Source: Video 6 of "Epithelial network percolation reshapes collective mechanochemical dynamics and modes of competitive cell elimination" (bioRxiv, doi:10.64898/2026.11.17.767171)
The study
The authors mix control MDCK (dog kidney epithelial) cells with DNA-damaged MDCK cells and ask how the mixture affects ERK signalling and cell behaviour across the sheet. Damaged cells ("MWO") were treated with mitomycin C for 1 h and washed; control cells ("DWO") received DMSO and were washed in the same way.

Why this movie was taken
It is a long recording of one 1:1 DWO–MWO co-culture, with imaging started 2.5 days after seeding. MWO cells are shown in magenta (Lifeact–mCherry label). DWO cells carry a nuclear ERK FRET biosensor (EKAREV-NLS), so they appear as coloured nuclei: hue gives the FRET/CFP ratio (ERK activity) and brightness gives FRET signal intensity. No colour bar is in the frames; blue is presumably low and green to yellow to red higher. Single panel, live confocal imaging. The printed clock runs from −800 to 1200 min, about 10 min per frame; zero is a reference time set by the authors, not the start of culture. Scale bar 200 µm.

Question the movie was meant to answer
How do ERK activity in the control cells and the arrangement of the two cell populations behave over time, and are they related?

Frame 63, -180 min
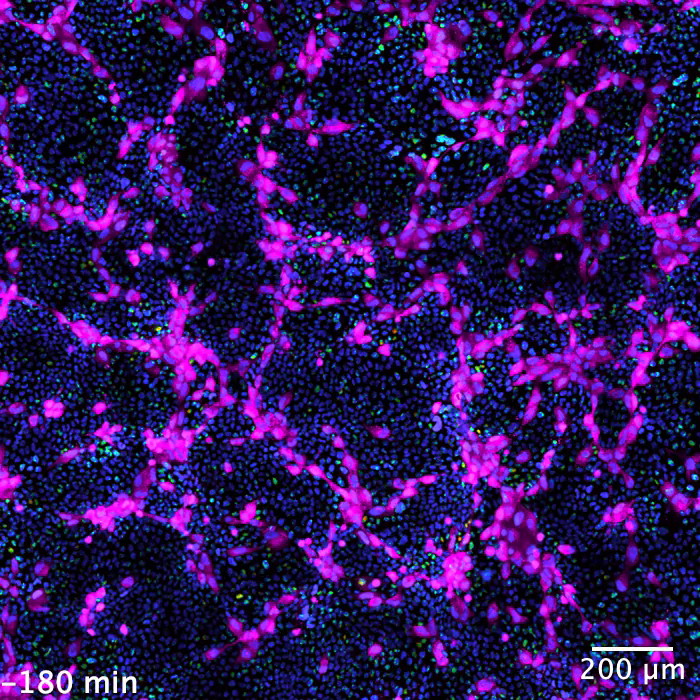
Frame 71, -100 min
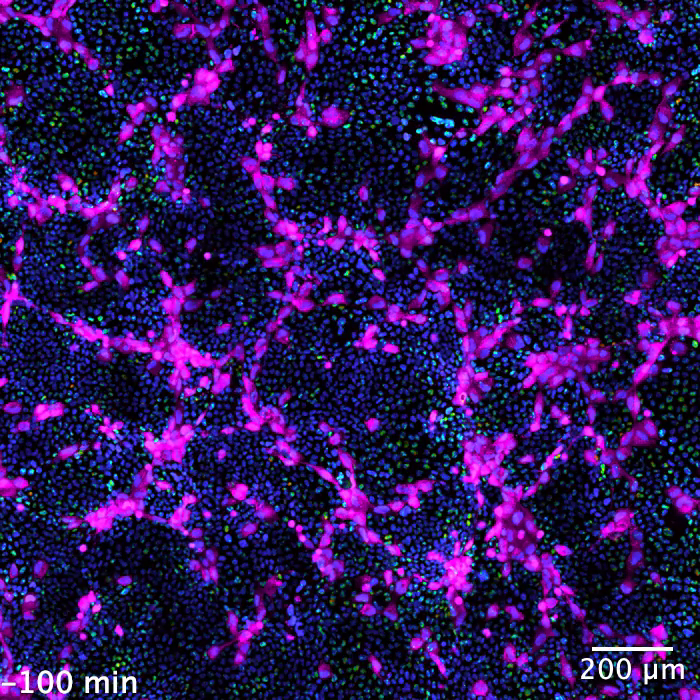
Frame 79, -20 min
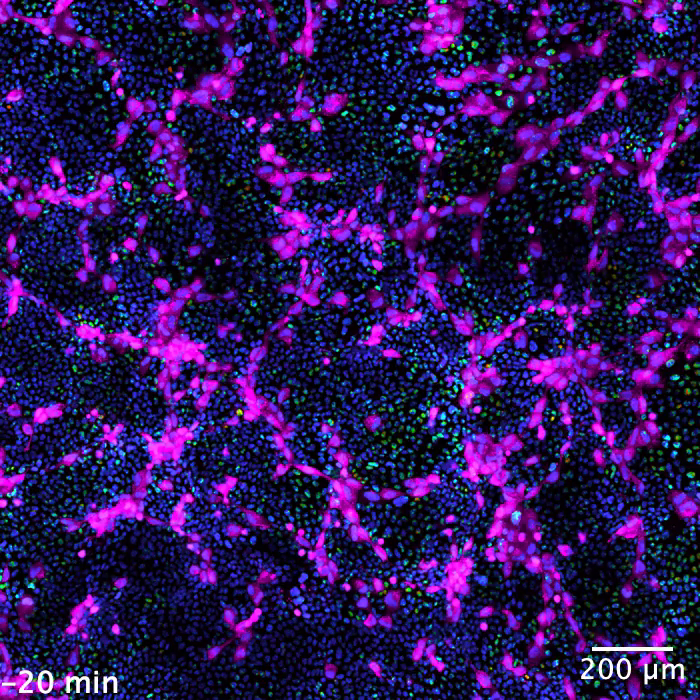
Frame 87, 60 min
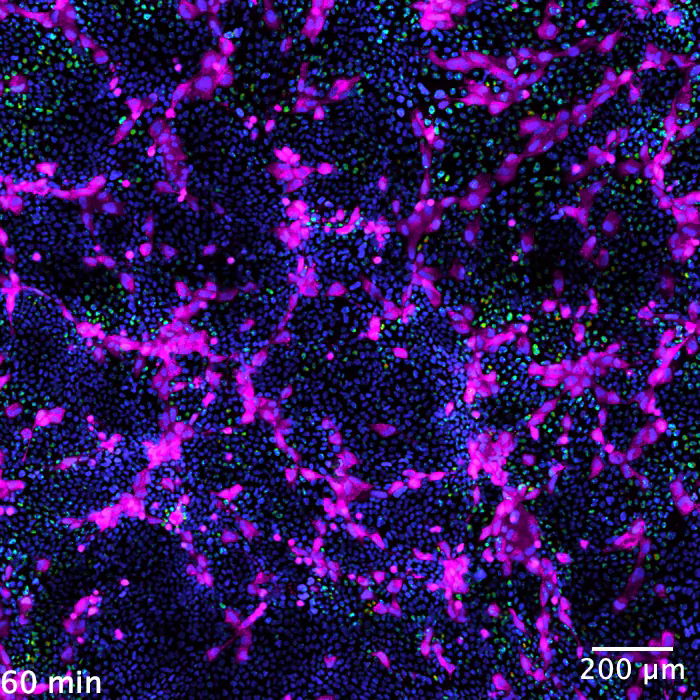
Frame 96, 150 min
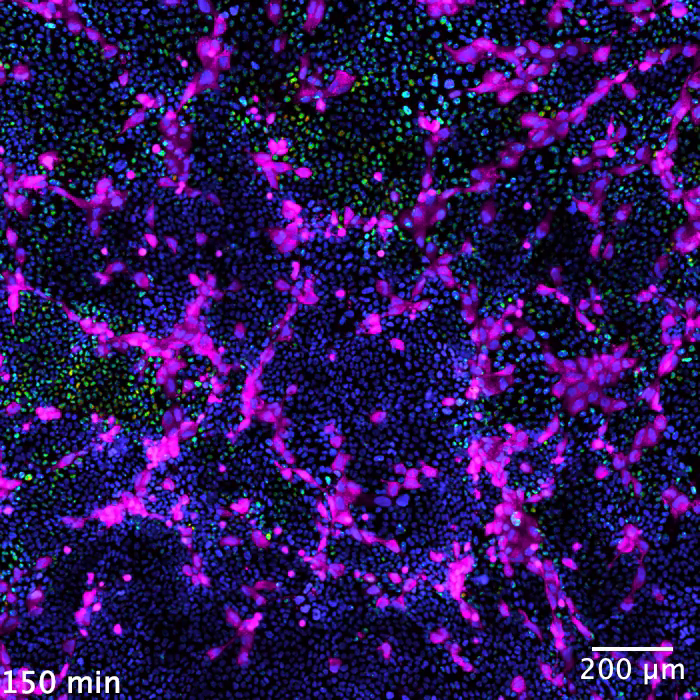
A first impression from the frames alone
Collective ERK activity starts soon after the MWO network loses long-range connection. Seen: MWO links fail and DWO domains open into one another between about -170 and -20 min. Scattered DWO pulses become domain-wide bouts from about 70 min. Known: ERK relay in MDCK sheets depends on neighbour coupling through EGFR ligands and mechanics. Inference: the sheet may cross a connectivity (percolation-like) threshold, above which the joined DWO tissue is large enough to sustain relay. Falling damping as MWO area shrinks, culture age and density change over the same period, so order alone does not prove cause.

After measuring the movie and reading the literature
Signalling waves start as damaged-cell barriers break up
In one recording of a mixed sheet of healthy and DNA-damaged kidney cells, strong shared ERK pulses appear in the healthy cells only after barriers of damaged cells begin to break up; this is the source paper's own headline result, and the movie alone cannot show that the break-up is the cause.

What cannot be tested comes first: this is one field, no second supplied movie crosses the transition, domains were not joined on command, and only a clipped colour display is available. Cause is untested.

The order of events is real. Healthy cells (DWO) share a sheet with DNA-damaged cells (MWO) that are gradually eliminated. Strong ERK bouts begin at +70 min or later in 49 of 49 blocks, and in none of 13-19 separate DWO domains before 0. ERK correlation length stays at 34-39 µm until -100 min, then reaches 86 µm at +100 and about 290 µm late in the movie. The start is soft: weak rises precede 0 in 8 of 49 blocks and come after +100 in 14. The colour scale clips low activity, but the paper's ratio traces agree that coherent oscillation is absent before 0.

The network side is less crisp. DWO area rises with no jump. Bare contacts join the domains before -200 min, whereas bridges of 19-29 µm appear between about -400 and beyond +400 min, depending on the mask. The reader's window of -170 to -20 min is plausible, not singled out.

Why do waves start? In the paper, sheets with few MWO cells already oscillate on Day 2, and an MWO boundary lowers variability in islands below about 600 µm while an inert boundary does not. Damping by MWO cells fits better than the reader's simple size limit. Some results sit awkwardly with a local percolation trigger. Weak onset does not follow domain size or MWO cover. The largest domain, 560-760 µm at -750 min, stayed uncorrelated until 0. The authors' simulation is still flat with the +190 min layout and shows waves only at +940, later than the real sheet. Against my doubt: that domain is a single case, cut by the frame and holding MWO islands, and strong bouts tend to come earlier in larger domains, though with each domain counted once only 1 of 6 tests reaches p<0.05. My hue metric also failed to separate the Video 1 conditions cleanly.

The claim is the preprint's title result, and the clock's zero is its percolation time. Figs. 1-4 already plot mixing ratio, island size, connectivity, ERK and simulation. Percolation of a signal is known in bacterial biofilms. All that remains is a small check of onset by domain, from one field. I judge the finding true, already reported, and its causal reading only partly supported.

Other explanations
1) Sheet-wide change (age, medium, motility), 0.25. For: weak onset does not track local MWO fraction (rho -0.01, p 0.97) or domain size at -750 (rho 0.05, p 0.73) over 49 blocks, and is never significantly earlier in bigger domains in six mask/time choices (rho +0.03 to +0.66; positive values may be noise in small domains). The lower-left domain (560-760 µm at -750, 710-930 at -500) had 2-tile correlation -0.01 to 0.06 before 0, then weak onset +90 and strong +180 to +270. Mean ERK and speed rise before 0 (Fig. 4E'). Against: it is one domain, cut by the frame and dotted with MWO islands; only 27 of 49 blocks start within 0-100 min; age alone fails because low-MWO sheets wave on Day 2.
2) Local domain size sets strength, 0.35 as a contributor. For: strong onset earlier in larger domains by blocks (rho -0.37, -0.63, -0.29 at -750, -400, -50) and later where MWO is dense (rho +0.34); amplitude at 150-300 min 0.118 v 0.075. Against: counting each domain once, the trend keeps its sign (rho -0.20 to -0.62) but reaches p<0.05 in only 1 of 6 tests; at 300-500 min the rest overtakes in correlation (0.56 v 0.41); neighbouring blocks are not independent.
3) Display clipping as the whole cause, <0.05: clipping is real, but ratio traces agree.
4) Crowding: disfavoured; 2815 to 2521 nuclei per mm2 from -800 to +200, an approximate count.

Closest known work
Nearest: source preprint 10.64898/2026.11.17.767171 (no PMC id; opened in part): same movie and claim, with a model; left over is only onset by domain.
PMC6907856 (opened, passages): percolation threshold for electrical signalling in bacterial biofilms; same principle, different organism.
PMC8548211 (opened, passages): MDCK ERK waves depend on EGFR ligands; same signal, no percolation.
PMC13507485 (not opened, search text): ablation and percolation in heart tissue.
PMC6438583 (not opened, search text): conduction through heart tissue with many non-conducting cells.

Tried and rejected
Bare-contact spanning as a clock: its date shifts by hours with mask and bridge width. Video 1 as control for the hue metric: amplitude is lower in 1:1 (0.031 v 0.039-0.042), but lag-1 correlation is similar (0.35 v 0.38-0.43) and the autocorrelation trough in 1:1 is as deep (-0.25 v -0.24 solo), so the metric does not reproduce the reported collapse there; colour scale, tile size and masks differ. Videos 3 v 4: amplitude 0.018 v 0.030, in the direction of Fig. 2K, but only 44% of tiles valid in Video 3. My earlier wording that onset is nearly simultaneous: narrowed, since 22 of 49 blocks fall outside 0-100 min. Density as cause: nearly flat. The metric detects the later waves in the main movie, so the silence before 0 is not a failure of the measure, apart from clipping.

